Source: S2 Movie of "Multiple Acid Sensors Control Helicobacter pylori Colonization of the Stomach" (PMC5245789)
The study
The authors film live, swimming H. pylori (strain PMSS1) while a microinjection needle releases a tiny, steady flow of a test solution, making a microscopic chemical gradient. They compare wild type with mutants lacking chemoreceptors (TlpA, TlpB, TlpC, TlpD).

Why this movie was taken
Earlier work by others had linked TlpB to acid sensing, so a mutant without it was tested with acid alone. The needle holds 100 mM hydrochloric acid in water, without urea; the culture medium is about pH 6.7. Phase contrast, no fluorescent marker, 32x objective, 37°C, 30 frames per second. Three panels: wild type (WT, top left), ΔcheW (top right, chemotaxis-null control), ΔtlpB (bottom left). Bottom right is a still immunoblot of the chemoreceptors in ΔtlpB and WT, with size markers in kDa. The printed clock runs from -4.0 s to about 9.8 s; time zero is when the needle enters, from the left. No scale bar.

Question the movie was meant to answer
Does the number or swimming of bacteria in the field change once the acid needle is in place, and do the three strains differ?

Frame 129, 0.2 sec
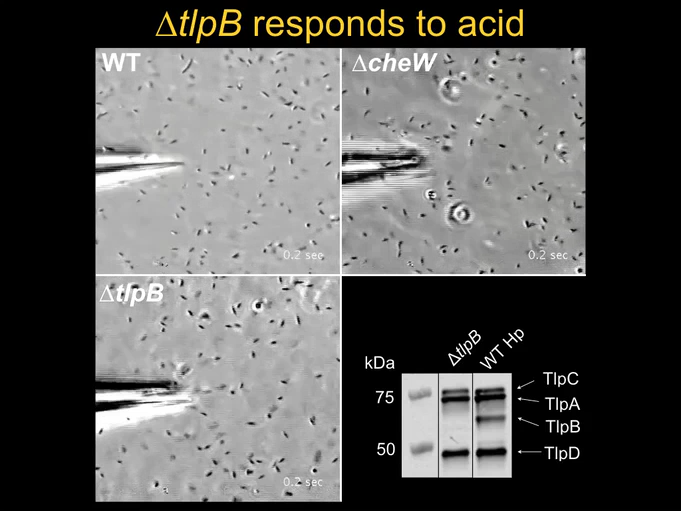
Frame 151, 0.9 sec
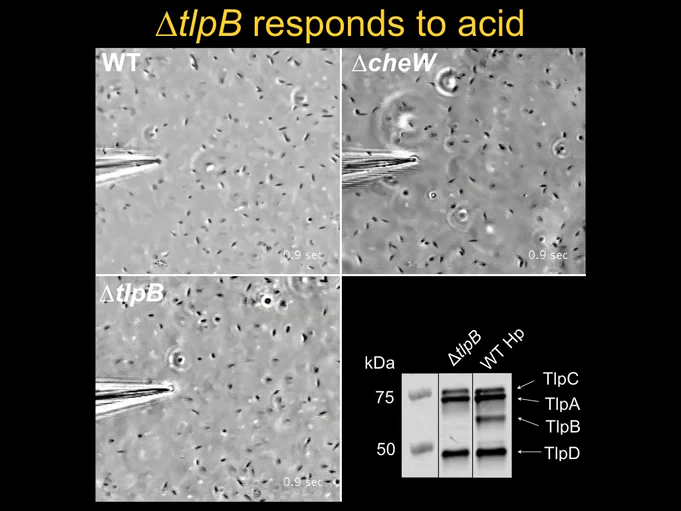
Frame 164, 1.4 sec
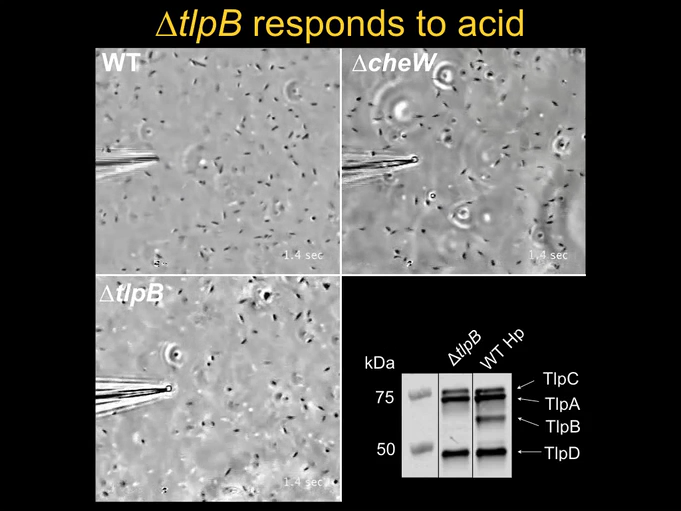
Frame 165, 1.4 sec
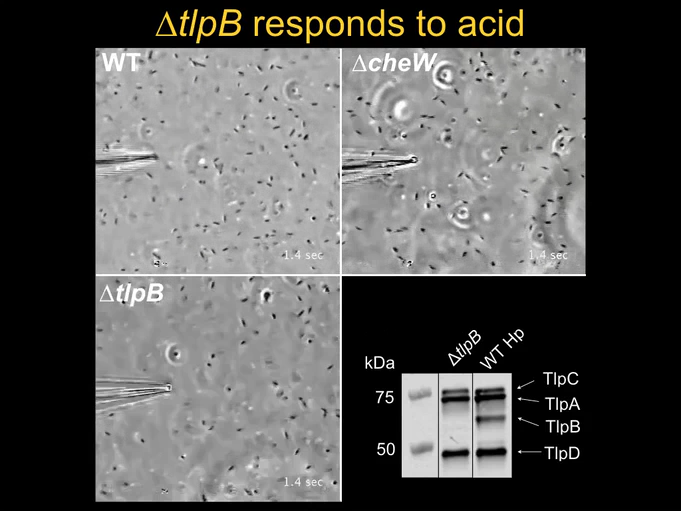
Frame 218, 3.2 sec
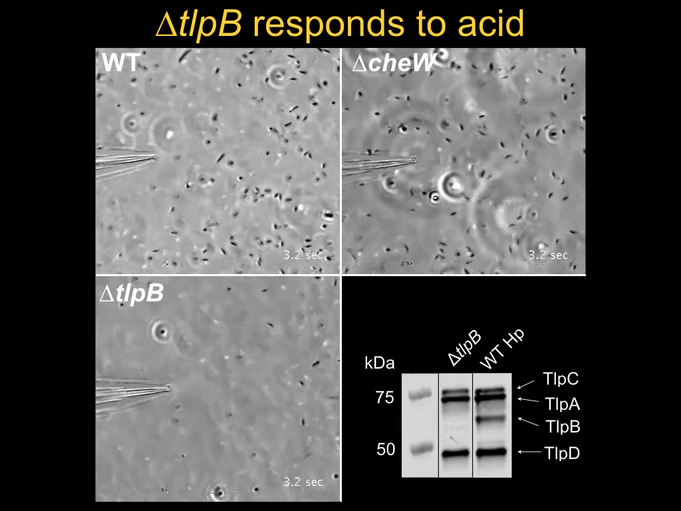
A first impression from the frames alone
Wild-type cells slow strongly and many become dot-like in acid, while cells of neither mutant do. Seen in frames: wild-type rods fall from about 30 µm/s to little more than 10 µm/s (speeds from the notes), and by about 8-10 s many appear as dots. ΔcheW cells remain rods at about 45 µm/s. The ΔtlpB cells left at the far edge still swim at about 40 µm/s, whereas wild-type cells beyond 70 µm were already at about 20 µm/s by 4.9 s. Avoidance by extra reversals alone should shorten paths without this loss of speed. Inference: signalling may hold motors in the slower mode, or cells may turn to swim vertically. Because ΔtlpB clears without obvious slowing, slowing and escape may be separable, with TlpB possibly contributing to slowing. A different acid dose or focal height could also explain the strain difference.

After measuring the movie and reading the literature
Swimmers leave acid; mostly already-slow cells remain
When acid is released, fast wild-type bacteria leave the view and cells that were mostly already slow remain, so the average seems to slow far more than individual bacteria do, although some tracked swimmers really do slow.

Tests that could not be run come first: 3D tracking, a pH map, motor direction, and replicate wild-type and ΔtlpB movies in HCl alone. One test came out partly against my main reading: some individual wild-type cells do slow.

The first reader saw wild-type H. pylori seem to slow and round up in acid while two mutants did not. The average is confirmed: wild-type median speed falls from 24-32 to 7 µm/s and the dot fraction rises from 0.23 to about 0.43; ΔcheW stays near 40 µm/s.

An average falls if cells change or if the fast ones leave. Leaving explains most of it. Slow wild-type cells number 29-35 per frame before acid and 26-27 at the end, while fast ones drop from 47-61 to 7. Stationary cells, counted without tracking, go from 34-39 through a brief 53 to 27-32. Dots become commoner as a fraction, not as a number. Of tracks ending slow after acid, 55 of 78 had begun slow and 11 had begun fast; in S3, 93 of 109 and 5. Only 13 of 47 stationary cells could be matched across needle entry, so identity is shown for some.

The strain contrast began before acid: wild type had two to three times as many stationary cells as ΔtlpB. The ΔtlpB median also fell, to about 6 µm/s, and Fig 3 shows dot-like residues in both strains.

Yet 24 of 50 tracked wild-type swimmers lost over 40% of their speed after acid, against 3 of 51 before; ΔcheW 12 of 60 against 7 of 34, ΔtlpB 3 of 15 against 12 of 38. Gains were as common as losses after acid (22 of 44), which fits stops and reversals better than steady slowing. It did not repeat in S3 (5 of 23 against 5 of 16), though S3 swimmers still present were slower after about 3 s. In S1, ΔtlpB swimmers slowed and wild type did not, opposite to a TlpB role. ΔtlpAD, blind to acid, kept 44-46 µm/s, so acid does not simply disable cells.

The authors counted motile cells only, excluded round particles and described cells that stop and reverse. Slower swimming modes and lower motility at low pH are known. The striking average is mainly survivor bias. What is left is a possible slowing of a subset, seen in one movie, with cause, tilt and TlpB dependence untested.

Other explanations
1. Sensing makes individual WT cells stop, reverse or swim slower: about 50% as a real contributor, about 15% as the main cause. For: 24/50 vs 3/51 in S2 WT, not in ΔcheW or ΔtlpB, and the paper says cells 'quickly stop, reverse direction'. Against: speed gains equally common after acid (22/44), the pre-acid WT baseline was itself speeding up (3 losses, 24 gains), >40% loss not repeated in S3. The slower clockwise mode (PMC7834020) is untested here; motor direction cannot be seen.
2. TlpB contributes to slowing: about 4%. After acid 24/50 WT vs 3/15 ΔtlpB is too few to decide. In S1 the sign is opposite: ΔtlpB swimmers 32-34 -> 23-25, WT 26-28 -> 30-32 (coarse sampling, urea present); track-level change there not significant. Fig 3 shows dot-like residues in both strains.
3. Direct acid damage as main cause: about 5%. Against: ΔtlpAD in HCl keeps 44-46 µm/s to 17 s, ΔcheW about 60.
4. A minority turns vertical: about 20%. Single focal plane cannot test it.
5. Needle insertion or refocus for part of the 1-2 s bump: about 10%. Against as main cause: S5 WT stays at 43-46.

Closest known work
PMC5245789 (source, opened): nearest. Reports loss of motile cells, stop-and-reverse at the acid boundary and faster ΔtlpB clearance, and sets round non-motile objects aside. Left over: speed of individual cells.
PMC7834020 (opened, passages): H. pylori swims slower with flagella clockwise; an attractant lowers clockwise bias. Same as the proposed slower mode; acid as repellent not tested in the passages read.
PMC10673263 (opened, passages): in BB10 at uniform pH, fewer motile and fast cells as pH falls, some immotile coccoid cells at pH 3, peak speed at pH 4. Differs: about 45 min exposure, no gradient.
Croxen 2006 (TlpB in pH taxis) seen only as a citation, not opened.

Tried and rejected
My first report gave survivor bias 85% and understated individual slowing; the added track test lowered it. Dish-wide acid paralysis: rejected by ΔtlpAD and ΔcheW. Needle alone: S5 WT does not slow. Uncorrected late S3 WT swimmer speeds replaced by drift-corrected values (drift about 3 µm/s was present before acid too). S1 ΔtlpB stationary rise (20 to 64-75) not used, because contrast changes at needle entry. Late ΔtlpB slow counts include needle-shaft false detections. Position matching found no clear persistent set in ΔtlpB. Not possible here: 3D tracking, pH map, motor direction, complementation, replicate WT/ΔtlpB movies in HCl alone.

